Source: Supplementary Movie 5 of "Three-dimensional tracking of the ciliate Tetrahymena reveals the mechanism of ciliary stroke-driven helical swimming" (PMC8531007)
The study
The authors follow fluorescent microbeads swallowed by free-swimming Tetrahymena, using a microscope whose prism splits the image in two so that depth can be calculated, to measure the cells' 3D swimming paths and body rotation.

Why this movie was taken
It is part of the tests of how calcium entering the cilia affects swimming. T. thermophila cells (strain SB 255), fed 0.2 µm fluorescent beads, were placed in buffer with Triton-X detergent, to make the membrane permeable, and 100 µM CaCl2; observation of such cells began within 30 s of adding this buffer. The movie is greyscale and shows only one of the two split images, as a tall strip with black on either side. The red circle was added by the authors to mark the cell to follow; other objects are not identified. Frames 11 ms apart, about 13 s in total, played at actual speed. No clock is printed. Field 769 µm high by 364 µm wide; scale bar 100 µm.

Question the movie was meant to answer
How does the circled cell swim after calcium stimulation, in which direction relative to its own front and rear, and does this stay the same over time?

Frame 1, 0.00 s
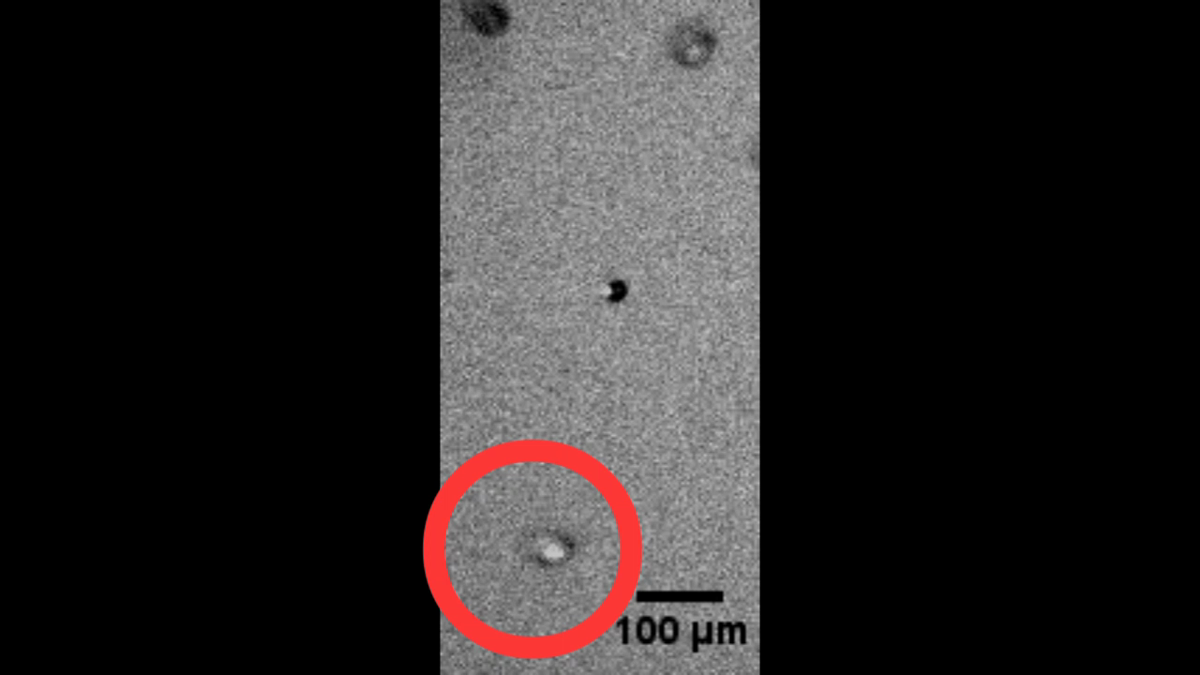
Tetrahymena is a single-celled swimmer, typically about 50 µm long, driven by hundreds of cilia in lengthwise rows; an oral apparatus near the front sweeps food, and here beads, into food vacuoles. From other work, each cilium normally makes its power stroke toward the rear, slightly obliquely, so the cell moves front-first while spinning on its long axis along a helical path. When the membrane depolarises, voltage-gated channels admit calcium into the cilia, where it acts on the axoneme to redirect the power stroke toward the front, and the cell backs up. An intact cell then pumps the calcium out and resumes forward swimming. Triton should bypass that control by making the membrane leaky, so 100 µM external calcium can reach the axonemes directly. The test is whether reversal follows, and whether it lasts while the cell can no longer restore low calcium but may also be losing ATP and integrity.

The circled cell still appears as one compact, slightly elongated body about 50 µm long, so it has not visibly disintegrated. Its bright interior could be swallowed beads or light focused by the cell body. Front and rear cannot be told apart yet, and a single frame shows neither motion nor ciliary beat.

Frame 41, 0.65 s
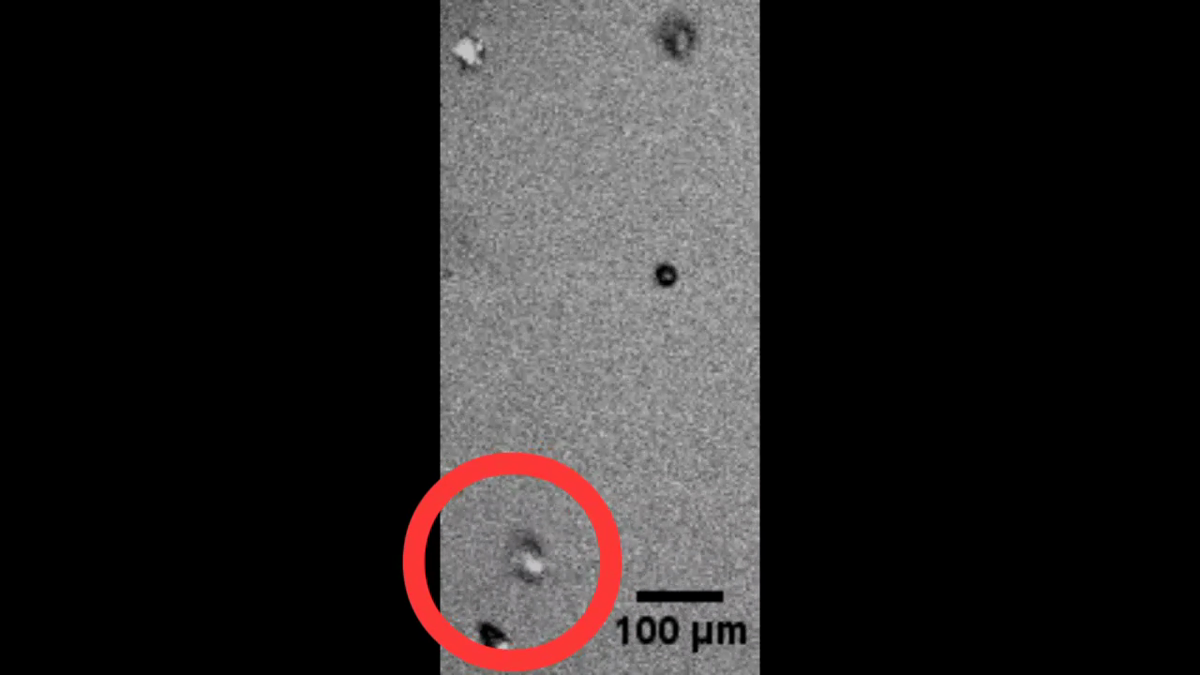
The circled cell is still propelling itself, so its permeabilised cilia apparently retain enough ATP to beat, and it is slowly backing up. It travels about 25-30 µm, roughly half a body length, or some 40 µm/s, against about 400 µm/s in freely swimming Tetrahymena (PMC12517402). Neighbouring bodies, probably other cells, move in different directions, which argues against bulk flow carrying this one along.

Its outline also swings: the long axis lies nearly crosswise at the start, tilts, returns crosswise by 0.32–0.44 s, then tilts again. A cycle of about 0.4 s fits a body that rotates or wobbles while making little headway. The bright interior stays at one end throughout, while the darker, tapered end sweeps between pointing right and pointing up-left. In the same paper's film of a bead-fed cell swimming without a stated stimulus, the bead-bright end trails and the dim narrow end leads, so the bright end here is probably the rear. The body drifts the other way, down and left, bright end first. Backward swimming is what calcium-redirected power strokes should give, although no oral apparatus or beat is resolved.

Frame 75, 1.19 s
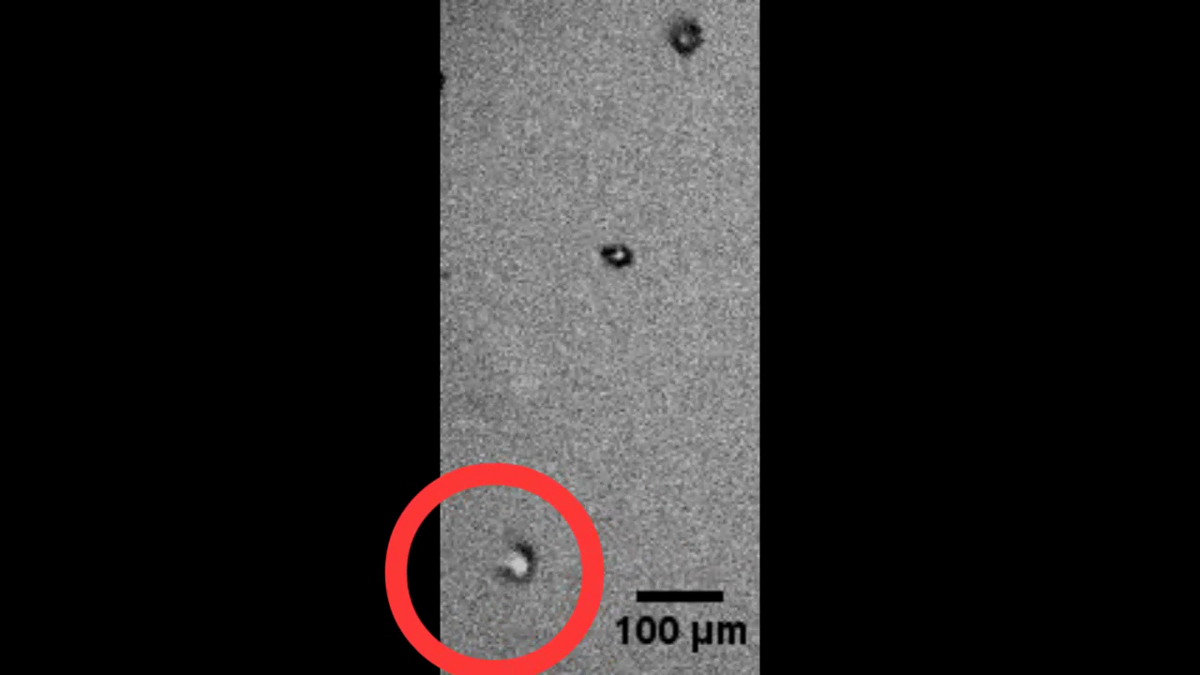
The circled cell keeps turning actively and still backs up, but even more slowly, so its cilia are working while little of their thrust becomes travel. Its body shifts only about 10–15 µm over 0.54 s, roughly 20–30 µm/s, and nearly all of that comes after 0.92 s. Meanwhile its profile swings from tilted to stretched crosswise at 0.82–0.92 s, then back to a shorter, tilted outline by 1.02 s. Since the crosswise view was last seen at 0.32–0.44 s, the turn repeats about every 0.5 s, slightly slower than my earlier estimate. That regularity suggests persistent ciliary torque on a wobbling body rather than random tumbling. From one crosswise view to the next the cell has moved about 15 µm, with both ends shifting alike toward the bright, probably rear, end. The reversal therefore outlasts a turn, which suggests that calcium still acts on the axonemes.

Neighbouring bodies, probably cells in the same buffer, move at very different speeds: one near the circled cell covers some 250 µm/s before leaving, another about 110 µm/s. Uneven permeabilisation could explain this, though it is a guess.

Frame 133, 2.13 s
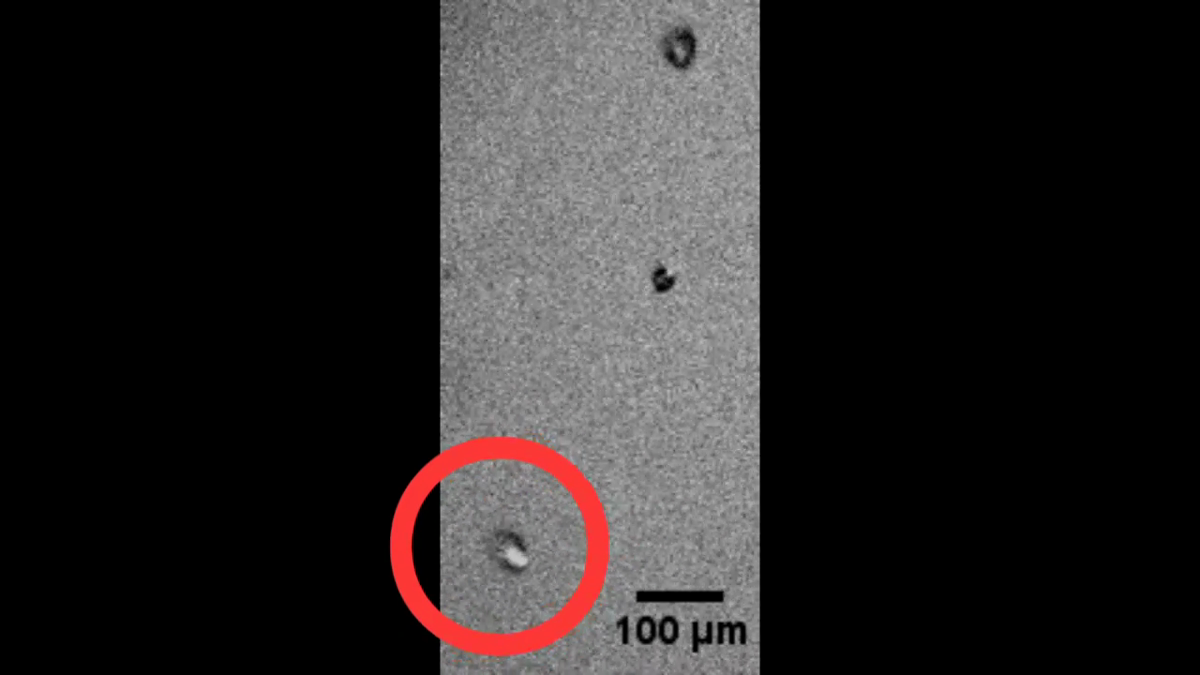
The circled cell's slow backing up comes to a halt and its thrust changes sign. The crosswise view at 1.35 s still lies about 12 µm further toward the bright end than the one before it. By the next crosswise view, around 1.82–1.97 s, the leftward drift has all but stopped and the body has begun to rise, and by 2.13 s it is creeping up at some 25–30 µm/s, toward the side where the dark end circles. The switch falls near 1.5 s. Torque does not pause at the change: the roughly 0.5 s turning cycle continues, so the cilia keep beating while the balance between forward and rearward thrust tips. Calcium falling in the cilia is a possible cause, but nothing here reports it.

In the crosswise views the dark end is plainly tapered and lies opposite the bright interior, as expected of the narrower front. On that reading the cell passes from slow backward to slow forward swimming.

The neighbouring bodies, probably cells, are less regular. One surges about 30 µm between 1.50 and 1.66 s, then slows; another moves some 50 µm one way by 1.66 s, then largely retraces its path, which could be a beat change or a wide helical loop. Such unlike movements favour thrust generated by each cell over flow.

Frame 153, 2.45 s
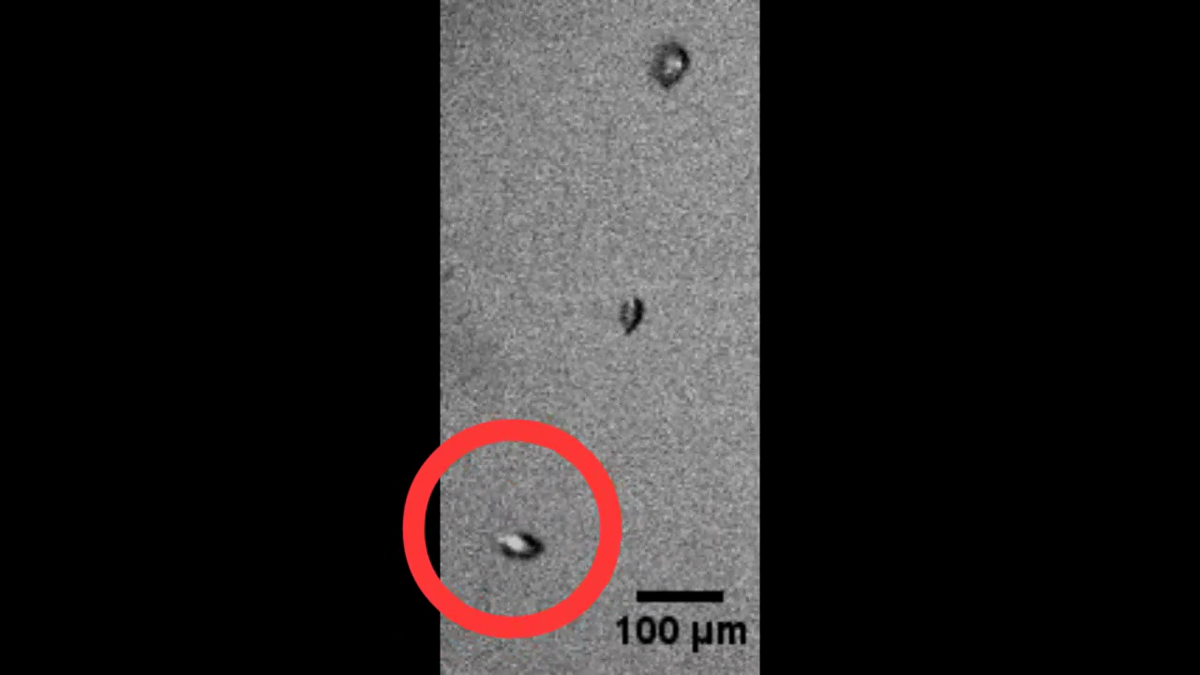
The circled cell continues its turning cycle while creeping forward, so its cilia still deliver torque more than propulsion. It shifts only about 10–12 µm in 0.32 s. Its tilted body steepens, foreshortens to a nearly round profile by 2.40 s, then opens crosswise at 2.45 s, a little over 0.5 s after the last crosswise view. Foreshortening points to the long axis swinging through depth, as in a wide wobble, rather than simple spinning on that axis.

The dark, tapered end again lies to the right and the bright interior opposite it, just as in the previous crosswise view, so the brightness keeps its place in the body and probably marks the rear. Since that view the cell has gained nearly 20 µm up and to the right, toward the side where the dark end circles. The dark-end-first drift that replaced the backing up is therefore holding, at about 30 µm/s, and is probably slow forward swimming.

The nearest neighbour, probably another cell, travels about 55 µm, speeding up as its profile lengthens, with its pointed end leading. If that is the front, it is swimming forward too.

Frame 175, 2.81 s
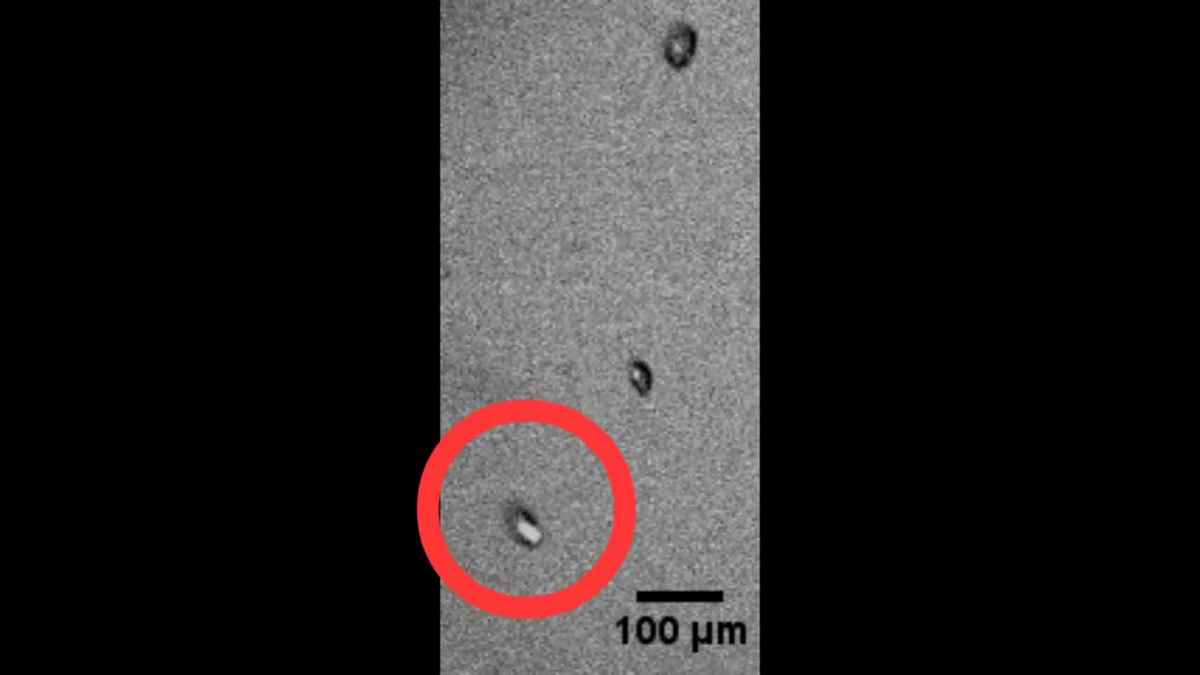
The circled cell's cilia now turn more of their torque into forward travel. After creeping along its crosswise axis until about 2.56 s, its body foreshortens by 2.63 s, then opens at a steeper tilt and moves about 20 µm in under 0.2 s, roughly 100 µm/s. Since this burst runs roughly along the body axis, probably part of a wobbling, helical path brings the thrust in line with the visible plane; a stronger beat is also possible, because even averaged over a whole turn the advance has roughly doubled since 2.1 s.

The dark end points right before the foreshortening and up-left afterwards, and the bright interior swings to the lower, trailing side with it. The whole body has therefore turned through depth with its bright rear fixed, and the dark end leads the burst.

The nearest neighbour, probably a cell, covers about 70 µm pointed end first, slowing late. The farther one drifts nearly 30 µm the opposite way, initially blunt end first. If the points are fronts, these cells differ in beat direction, but that remains a guess.

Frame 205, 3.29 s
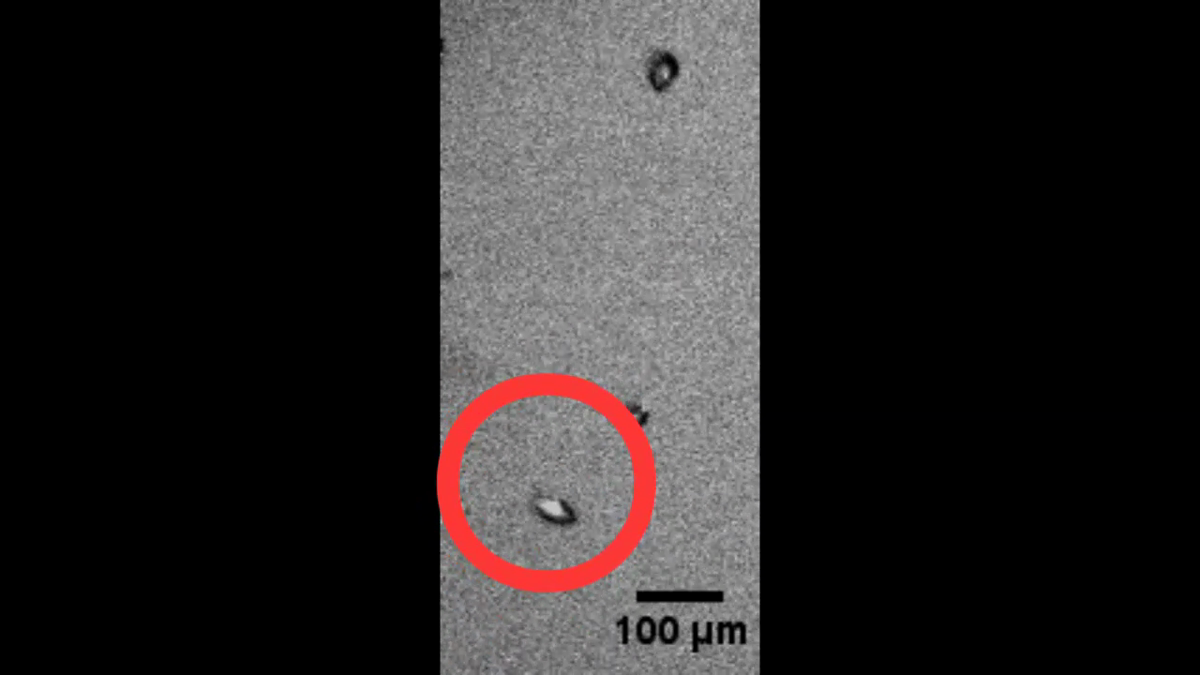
The circled cell now converts more of its ciliary beating into forward travel, but along a strongly bent path. It covers a net distance of about 40 µm in 0.48 s, against about 10 µm in the 0.3 s before the burst. Its body stands up steeply until 2.97 s, foreshortens by 3.05 s, then opens crosswise by 3.13 s and advances sideways at roughly 100 µm/s, slowing at the end. Thrust therefore persists while its direction turns with the body, as a wide, helical wobble would produce.

The darker, tapered end sweeps round and leads, with the bright interior trailing throughout. With the tapered end as the probable front, this is forward swimming: the power strokes now drive water mainly rearward again, despite the external calcium.

The farthest neighbour, probably a cell, foreshortens, then heads back pointed end first. Its earlier opposite drift may thus have been wobble or a temporary beat change.

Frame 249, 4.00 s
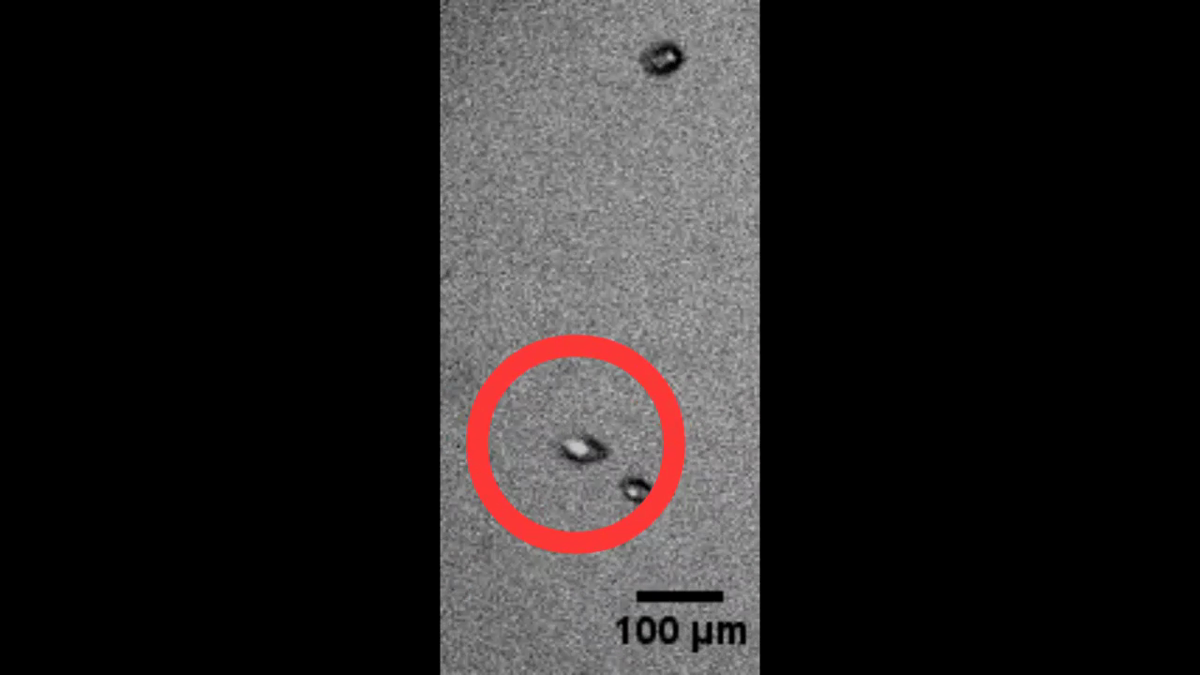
The circled cell's cilia now deliver sustained forward propulsion instead of mostly torque: it covers about 75 µm net in 0.71 s, and after a slow start holds roughly 115–140 µm/s. Its path bends as its body swings. It foreshortens at 3.40 s, tilts steeply and climbs away until 3.65 s, then turns crosswise by 3.89 s and veers with it. Crosswise views now come about 0.7 s apart rather than 0.5 s, so the wobble has slowed while travel improved. Perhaps the power strokes now point more nearly along the body axis.

After the foreshortening, the darker tapered end again leads and the bright end trails, so the probable front has stayed ahead through another turn. The quick turning with little travel went with backing up; slower turning goes with forward swimming.

The nearest neighbour, probably a cell, curves past within about 60 µm in the opposite direction, which excludes shared flow as the main driver. The farthest one loops nearly back to its start, supporting a wide helical path over a beat reversal.

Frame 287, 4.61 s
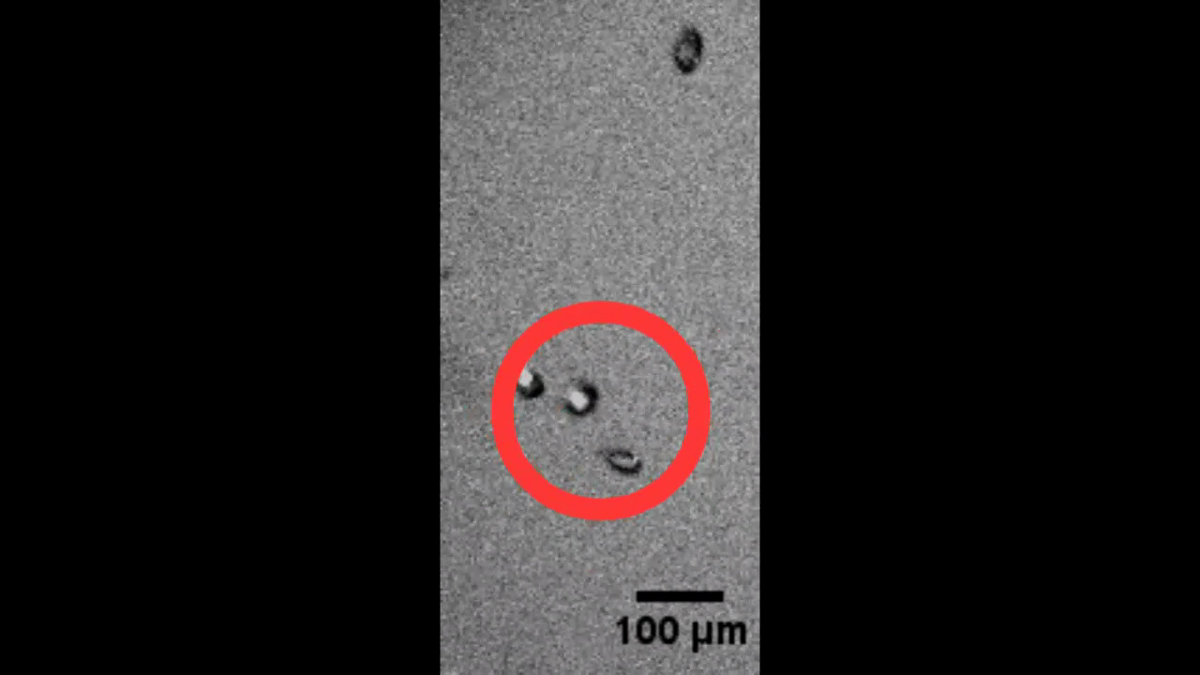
The circled cell's cilia keep up both forward thrust and turning, and its path now looks like a wide helix. It creeps at about 50 µm/s while its body foreshortens around 4.10–4.21 s, then moves at roughly 120 µm/s, for a net gain of nearly 60 µm. The heading swings from rightward to up and left, then starts veering right again by 4.61 s, as the body foreshortens once more. That return, some 0.7–0.8 s after the last rightward veer, fits the slower cycle. The slow phase may partly be travel through depth, which this single view hides.

After the turn, the dark end again leads and the bright end trails, so the cell has now swum forward, on the probable polarity, through several turns without a new reversal.

A newly arrived body, probably a cell, also leads with its dark end but at about 200 µm/s, so propulsion still varies between cells. The farthest one reverses course as it foreshortens, again consistent with looping.

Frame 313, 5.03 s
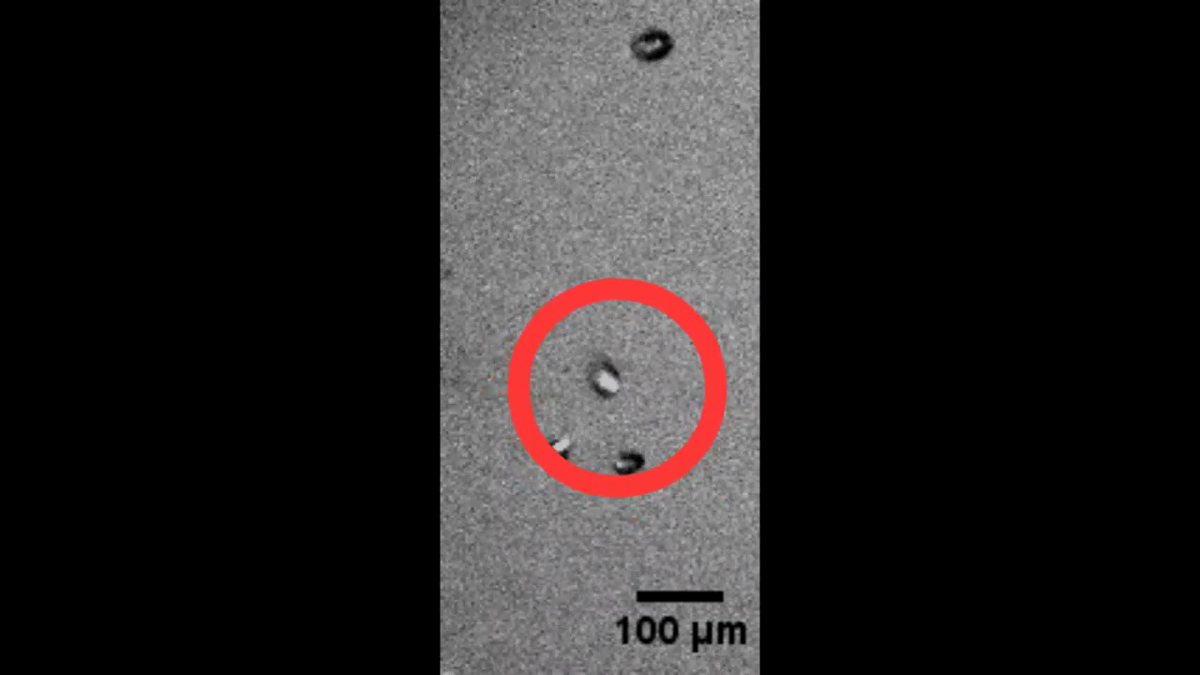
The circled cell's cilia keep driving it forward round the same helix-like path, with the same end still leading. It gains about 37 µm in 0.42 s: roughly 120–130 µm/s rightward while the body lies stretched crosswise to 4.82 s, then more slowly as the body foreshortens near 4.97 s and reopens with its dark end pointing up and left. The path bends upward with that end, so thrust again follows the body axis; the slowing is probably partly travel through depth. The previous crosswise view was at 3.89 s, so the cycle is now nearer 0.8–0.9 s than the 0.7 s I gave, perhaps because ciliary torque is weakening or its direction is shifting.

The fast neighbour, probably a cell, also leads with its dark end at about 220 µm/s, while the one below turns end-on almost in place. The farthest continues its loop. These cells remain unequally propelled, but none moves steadily bright end first, so none is clearly backing up.

